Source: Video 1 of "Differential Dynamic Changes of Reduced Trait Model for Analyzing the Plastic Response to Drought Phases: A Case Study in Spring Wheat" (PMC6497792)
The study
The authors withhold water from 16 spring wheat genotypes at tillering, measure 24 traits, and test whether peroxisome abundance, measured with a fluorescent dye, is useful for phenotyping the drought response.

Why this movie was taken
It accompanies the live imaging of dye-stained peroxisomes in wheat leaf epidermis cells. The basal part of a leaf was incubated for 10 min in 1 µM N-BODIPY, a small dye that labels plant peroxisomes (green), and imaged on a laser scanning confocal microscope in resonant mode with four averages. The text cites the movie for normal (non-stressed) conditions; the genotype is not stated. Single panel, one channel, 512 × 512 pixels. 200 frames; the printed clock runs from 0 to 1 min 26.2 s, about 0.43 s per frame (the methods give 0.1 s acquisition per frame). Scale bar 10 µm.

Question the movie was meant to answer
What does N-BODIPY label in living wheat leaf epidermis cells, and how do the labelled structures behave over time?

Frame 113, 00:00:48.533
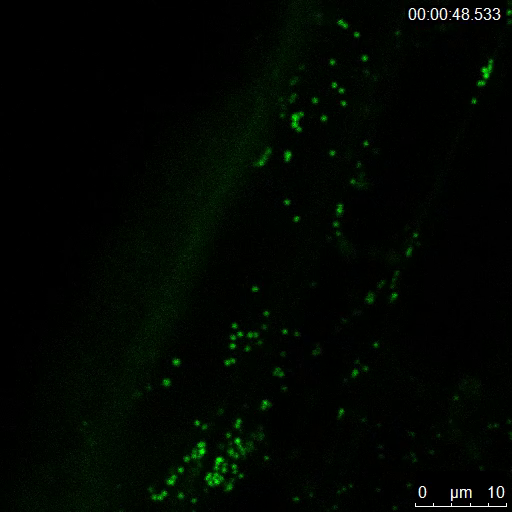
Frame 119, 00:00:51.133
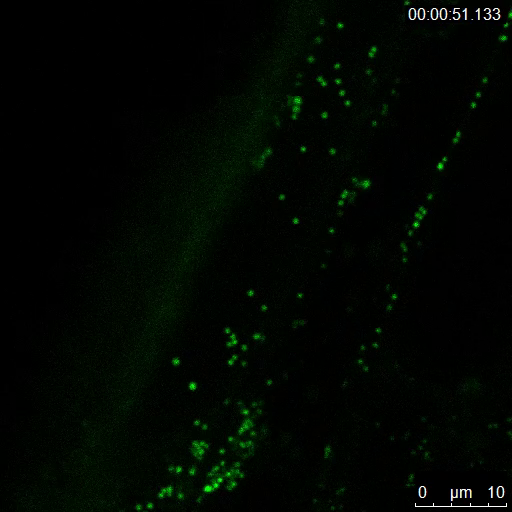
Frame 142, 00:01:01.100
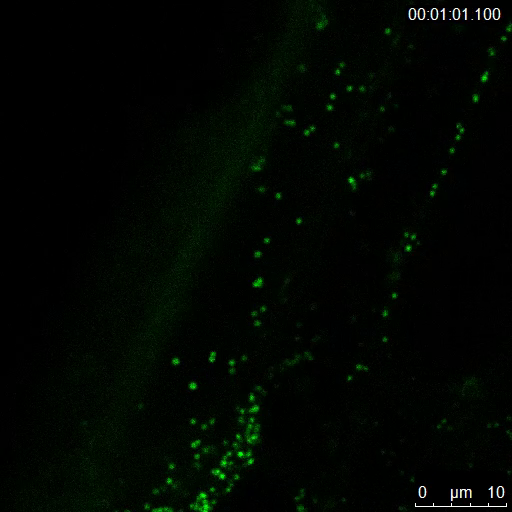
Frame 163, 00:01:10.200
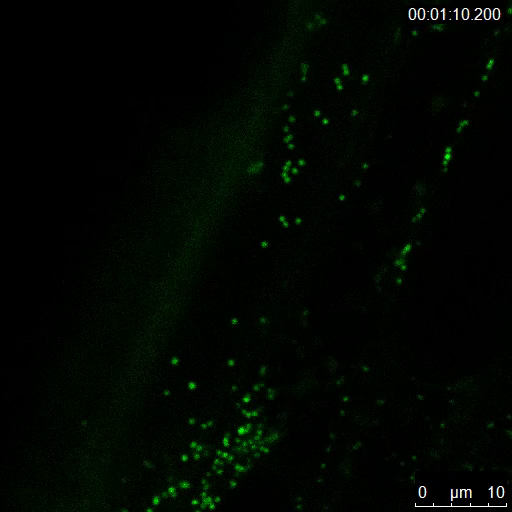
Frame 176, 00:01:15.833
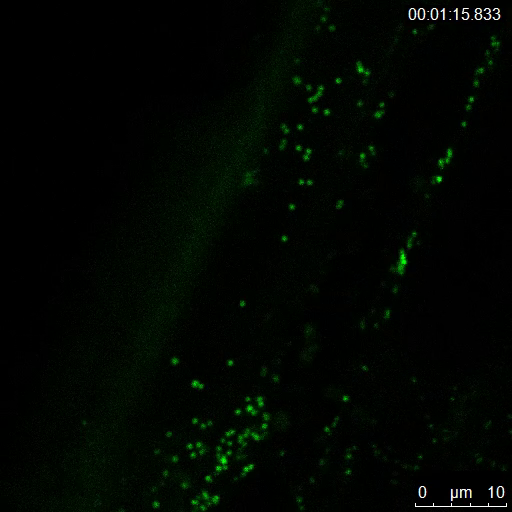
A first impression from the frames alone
The return strand seems to swing and bow toward the stream's base before its traffic stops. Frames: the oblique traffic has slowed by about 59 s. At 61.1-61.5 s a faint, continuous-looking file forms an arch and then an almost transverse bar ending near the stream's base. The site is nearly empty afterwards, and organelles later fill a lower strand. Known: transvacuolar strands migrate, merge and collapse as actin and tonoplast remodel. Inference: the strand itself may have swept sideways and merged with the basal cytoplasm, switching the cell's circulation route within seconds. The notes record the rerouting, but not that the path's shape changes first. A convoy sinking or crossing out of focus is the main alternative.

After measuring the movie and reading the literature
A cytoplasmic organelle lane bows, then nearly empties
In one wheat leaf cell, the last clear convoy of stained organelles on a slanting lane took a path bowed about half a micrometre to one micrometre off the usual line and turned crosswise into the main stream, after which the lane was almost unused, although an equally large shift earlier in the movie did not stop traffic.

What cannot be known here comes first. The movie has no membrane or actin marker, no depth series and no companion movie, so whether a cytoplasmic strand itself moved, or merged with other cytoplasm, is untested. Everything below concerns one lane in one cell.

Peroxisomes in this wheat epidermal cell run in narrow lanes. One lane runs obliquely from a junction on the right-hand track to the base of the central stream, and is sharp in frames 100-127. Between frames 73 and 128 bodies in its upper stretch stay on one curve: none of 74 detections lies more than 5 pixels to the upper left. In frames 129-139, 11 of 19 do, about half a micrometre to one micrometre off. Mostly this is one convoy. It returns to the line, then turns 20-30 degrees across it at frames 142-143; none of 12 earlier groups in that stretch was so turned. It then curls and joins the base. It travels more slowly than earlier traffic, and mid-lane detections then fall to zero. Drift and repeated frames do not explain this.

Four measurements speak against the story of a strand that swings first and then loses its traffic. The lane was displaced by the same amount in frames 1-22 and traffic went on, so only 1 of 2 displacements was followed by emptying. Mid-lane traffic already has a gap from frame 125 to 136. Bodies in frames 129-144 are dimmer and blurrier, so part of the change may be movement out of focus. A faint convoy enters the lane again at frames 169-172.

My best reading, at about even odds, is that this lane wanders sideways as living strands and actin bundles do, and that it lost in-focus traffic at about the same time. A lane tilting out of focus, or one convoy switching to a neighbouring bundle, remains possible. Cause and order are not established.

The source paper says only that labelled peroxisomes show rapid movements and static phases, and that the movie illustrates streaming; Figures 2 and 8 contain no tracks. The nearest paper I opened already describes transvacuolar strands as transient and highly mobile under actomyosin control, and fast organelles are known to follow actin cables in such strands. What is left is a single wheat example of a familiar behaviour.

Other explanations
1. Lane tilts or sinks out of focus and stays intact (about 27%). For: spots at 129-144 are dimmer (19.7 against 24.8) and blurrier (centre/ring 2.65 against 3.19); blurred bodies re-enter at 169-172. Against: focus alone does not rotate a convoy into the stream. It may coexist with the best explanation. Test needed: z-stack; cannot be run.
2. One convoy switches to a branch or neighbouring bundle; the original lane does not move (about 20%). For: mainly one convoy, whose front joins the side of the central stream. Against: single offset bodies at 129 and 132. Not excluded.
3. Jam: the front stalls at the base and the tail piles up. Likely contributes to the bar and ring at 143-146 but does not explain the upper bow at 132-136.
4. Drift, splice or bleaching (under 3%): not supported.

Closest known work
Nearest opened: PMC4411111, Arabidopsis: calls transvacuolar strands 'transient and highly mobile', says the vacuole membrane constantly remodels with strand formation, and gives actomyosin control as the current model. It cites Ruthardt et al. 2005 on four-dimensional imaging of strand dynamics in tobacco BY-2 cells (not opened). Same: mobile, transient strands. Left as new: only one example, in wheat, of a peroxisome lane shifting and losing in-focus traffic within seconds.
PMC2504477 (opened): fast organelles follow actin cables in transvacuolar strands. Same: lanes as tracks. Different: passages read do not describe a lane swinging and emptying.
PMC3953408 (opened): circular actin bundles carry mitochondria round a turn in root hairs. Same: organelles turning between opposed tracks; different cell and no lane loss in the passages read.
PMC1190192 (opened): 3-D tonoplast architecture with many strands in tobacco cells; no swing in the passages read.

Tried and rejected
Drift or repeated frames: rejected. Bodies sliding along one unchanging curve: rejected for s 30-70. Displacement unique to the moments before emptying: rejected, present in frames 1-22 too. Complete abandonment: rejected, faint reuse at 169-172. Clean order of shape before traffic: not supported. Rotated groups also appear after frame 143 (-46 to +31 degrees), so angle alone does not mark one moment. Offsets at s over 130 not relied on, because the central stream contaminates them. Searches in checks gave no report of a lane swinging before rerouting; only open papers are indexed.

